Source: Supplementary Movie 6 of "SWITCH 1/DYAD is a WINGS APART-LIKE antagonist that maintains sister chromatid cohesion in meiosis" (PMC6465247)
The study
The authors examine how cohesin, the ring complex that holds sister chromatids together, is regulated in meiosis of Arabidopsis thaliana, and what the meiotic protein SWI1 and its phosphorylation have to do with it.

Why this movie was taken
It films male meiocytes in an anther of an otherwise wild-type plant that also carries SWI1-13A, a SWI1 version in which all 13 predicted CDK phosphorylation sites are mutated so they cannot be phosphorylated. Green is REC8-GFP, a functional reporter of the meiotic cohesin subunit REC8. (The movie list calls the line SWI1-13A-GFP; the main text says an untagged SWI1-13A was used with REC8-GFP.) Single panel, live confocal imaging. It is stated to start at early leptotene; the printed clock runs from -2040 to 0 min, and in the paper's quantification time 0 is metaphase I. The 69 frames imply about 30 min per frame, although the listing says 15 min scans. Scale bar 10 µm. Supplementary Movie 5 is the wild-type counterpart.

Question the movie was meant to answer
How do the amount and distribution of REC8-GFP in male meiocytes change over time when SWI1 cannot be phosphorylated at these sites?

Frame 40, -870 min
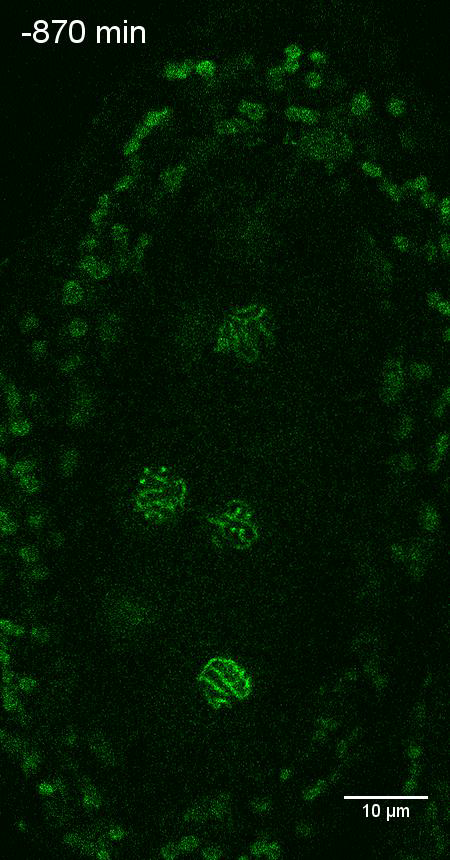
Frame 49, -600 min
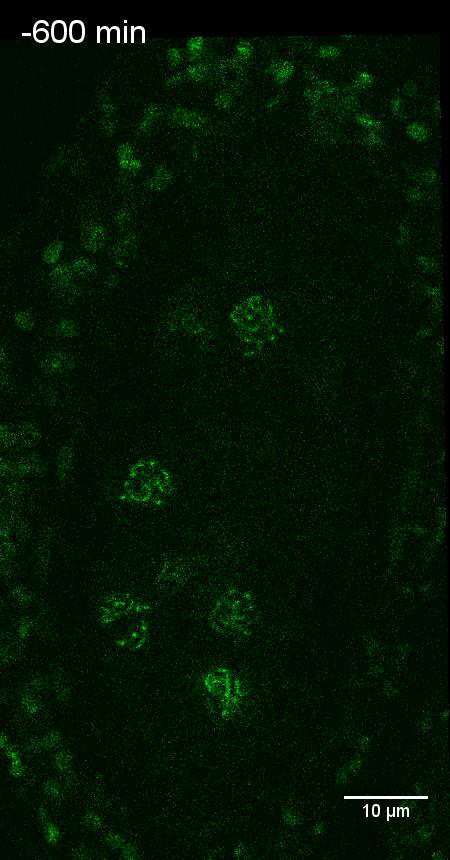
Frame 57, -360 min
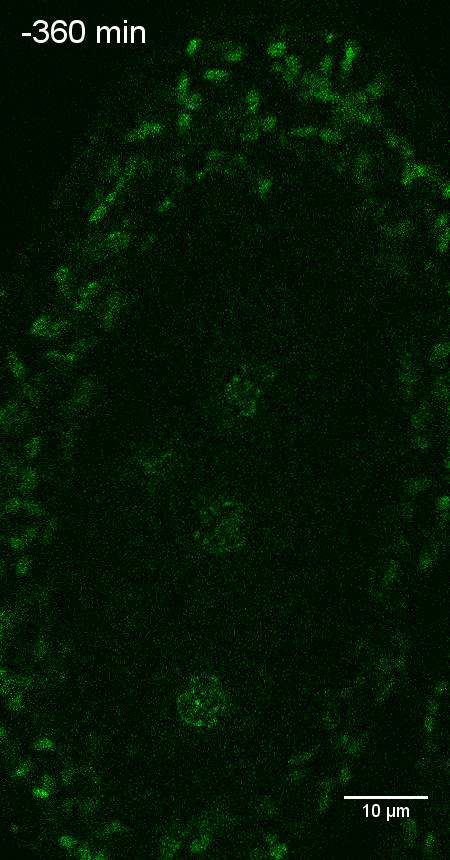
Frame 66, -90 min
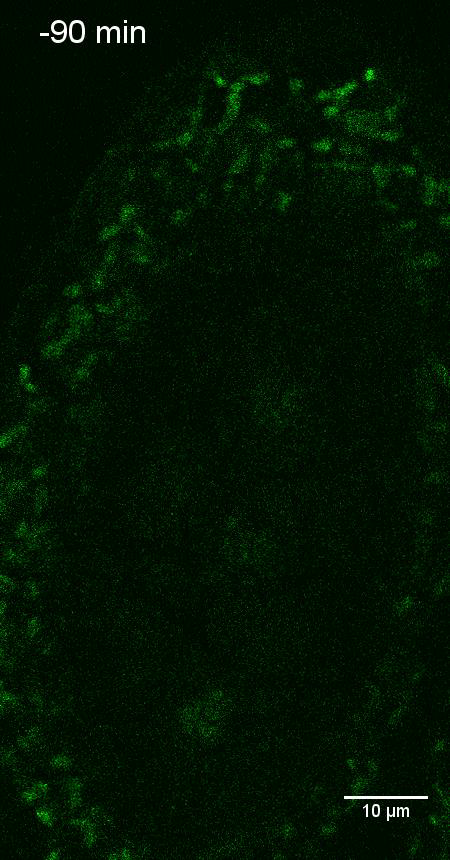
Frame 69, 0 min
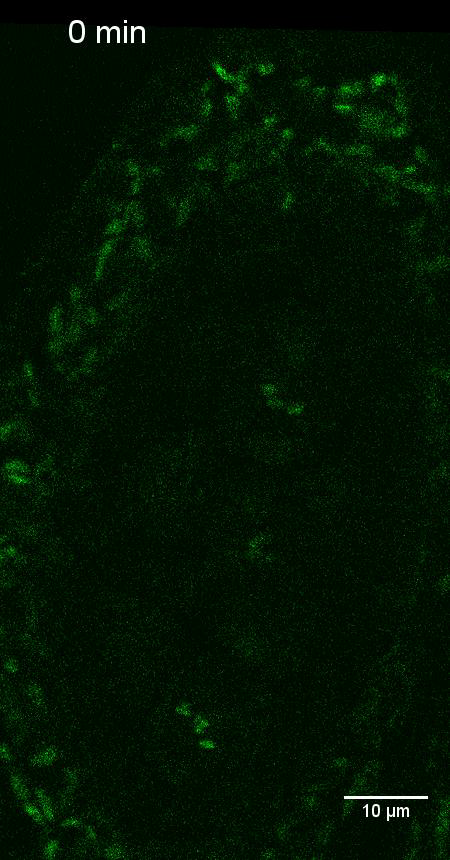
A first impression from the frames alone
Modestly larger late REC8 residue, and relatively bright REC8 on metaphase I bivalents. Seen: at -90 min the nuclei keep a faint but measurable haze (my notes: about 13-15% of peak, against 6-7% in the wild-type movies), and at 0 min compact bodies stand out (brightest spot about 60% of its cell's prophase peak, against at most about a third in wild type). Inference: unphosphorylatable SWI1 may protect a fraction of REC8 from WAPL while most is still lost, perhaps because normal SWI1 is also present. This bears most directly on the question, but it rests on one anther and single sections.

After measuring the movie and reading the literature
Slightly more leftover cohesin, already in the paper
In one anther carrying SWI1 that cannot be phosphorylated, a larger fraction of the chromosome-holding protein REC8 is left shortly before the first meiotic division than in two wild-type movies, an effect the source paper already plots and explains.

As meiocytes pass through prophase I, WAPL strips most REC8 cohesin from chromosomes. If SWI1 that cannot be phosphorylated blocks WAPL for longer, more REC8 should survive to metaphase I. The first reader saw a larger late residue and bright REC8 on metaphase bivalents.

The metaphase half of that claim does not stand on this movie. Across six nuclei, whole-section signal and brightest spot exceed the wild-type maximum in only two of six, and neither distribution separates from eleven wild-type nuclei (p=0.66 and 0.88). The '60%' spot belongs to one tracked cell, 0.56 of its own peak, whose section signal is only about 0.15. Condensation gathers little protein into small bright bodies, and wild-type spots brighten at 0 min too.

The haze before metaphase does stand, in relative terms. Between -180 and -60 min, six of six nuclei exceed the wild-type median fraction of peak, though only three of six exceed the wild-type maximum, one barely. At -90 min the means are 8.1% against 2.8% and 2.5%. One nucleus at 19% contributes much, and by -30 min the gap has shrunk. A similar measurement gives 54-65% in wapl1 wapl2, so strong retention would be detected.

The denominator matters. The prophase peak is lower here in displayed counts (70 against 101 and 123). Unnormalised, the pre-metaphase difference is only suggestive (median 5.3 against 2.1, p=0.06) and the metaphase medians run the other way (4.9 against 7.0). Display scaling differs between movies, so counts settle nothing. Bleaching would lower the late signal in this longest movie.

Seen, then: a larger relative residue before metaphase in one anther. Untested: its cause, its dependence on WAPL, and its size in whole nuclei. No second movie of this genotype exists.

The source paper already reports the effect with replication. Its text gives ~20% against ~10% at metaphase I, n=3, and ~55% in wapl1 wapl2, citing this movie. Fig. 8b plots a significant difference from -5 h to 0 h, by a method normalised to the maximum. Fig. 6c and Supplementary Fig. 8b show SWI1-13A-GFP persisting, faintly by metaphase I, and Supplementary Fig. 12 shows entangled chromosomes. The authors give the same explanation and suggest that the mutated protein may inhibit WAPL less well. Earlier work showed strong REC8 retention without WAPL and live REC8 on normal metaphase chromosomes.

The observation is partly confirmed, and nothing biological in it is new.

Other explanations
(a) Normalisation: a lower prophase peak (dimmer line, lower gain, or earlier eviction) inflates the residual fraction. For: metaphase I counts are not above wild type (median 4.9 against 7.0), peak 70.5 against 101 and 123. Against: pre-metaphase counts still lean higher (5.3 against 2.1, p=0.06); using chloroplasts as a rough gain guide, this movie and Movie 5 have similar peaks (about 0.93 and 1.06 of chloroplast level), but chloroplasts are not a calibrated standard. About 40% as a contributor, 20% as the whole explanation in this movie.
(b) Compaction and focus: the bright spots are condensed chromatin in one section. For: spot 0.56 but section signal only about 0.15 in the same cell, and spots also brighten at 0 min in wild type and wapl1 wapl2. About 85% as the main reason for the '60%' figure. It does not explain the haze, although one well-focused nucleus (19.4%) contributes strongly to the mean.
(c) Bleaching or contrast: bleaching would lower, not raise, the late signal in this longest movie. Chloroplasts are steady here and in Movie 5 but fall about 20-40% in Movie 1, which may lower that control. Zero-clipping near late wild-type nuclei is 1-4% of pixels. About 10% as a material cause.
(d) Signal from SWI1-13A-GFP itself, as the movie title says. For: that protein is faintly present on chromosomes to metaphase I. Against: the text says an untagged version was made for this experiment. About 5-8%.

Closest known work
Nearest: PMC6465247 (source, opened): same genotype, reporter, window, direction and explanation. Left as new: nothing biological, only that single-spot brightness and unnormalised counts in this movie do not separate from wild type at metaphase I.
PMC4102442 (opened): Arabidopsis wapl1 wapl2 keeps strong REC8/SYN1 to metaphase I and anaphase I; same pathway, stronger effect, fixed cells.
PMC6559805 (opened): live wild-type REC8-GFP on condensed metaphase I chromosomes, then at centromeres in anaphase I; bright compact bodies are normal.
PMC11148194 (opened): Arabidopsis SORORIN; cites SWI1 as the prophase I WAPL antagonist; no 13A REC8 data in the passages read.
PMC6317811 (abstract opening only): cohesin release by phosphorylated Wapl in yeast meiosis; different regulator.

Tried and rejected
Brightest-blob picking per frame: late values of roughly 8-14 in this and the wild-type movies, because it selects noise maxima and sometimes chloroplasts; replaced by fixed nuclei with a matched null. Chloroplasts as a gain reference: vary with section and drift in Movie 1. Per-cell tracking was done for only 1 cell, which leaves focus at frames 53, 61 and 68. A metaphase I difference across all six nuclei: tested, not found. Restricting to three visible bivalent groups raises the fraction to about 14%, but this is a choice made after seeing them. Half-loss times (below 50% of peak at -990 min against -570 and -510) fit the paper's earlier start of loss and were not pursued.

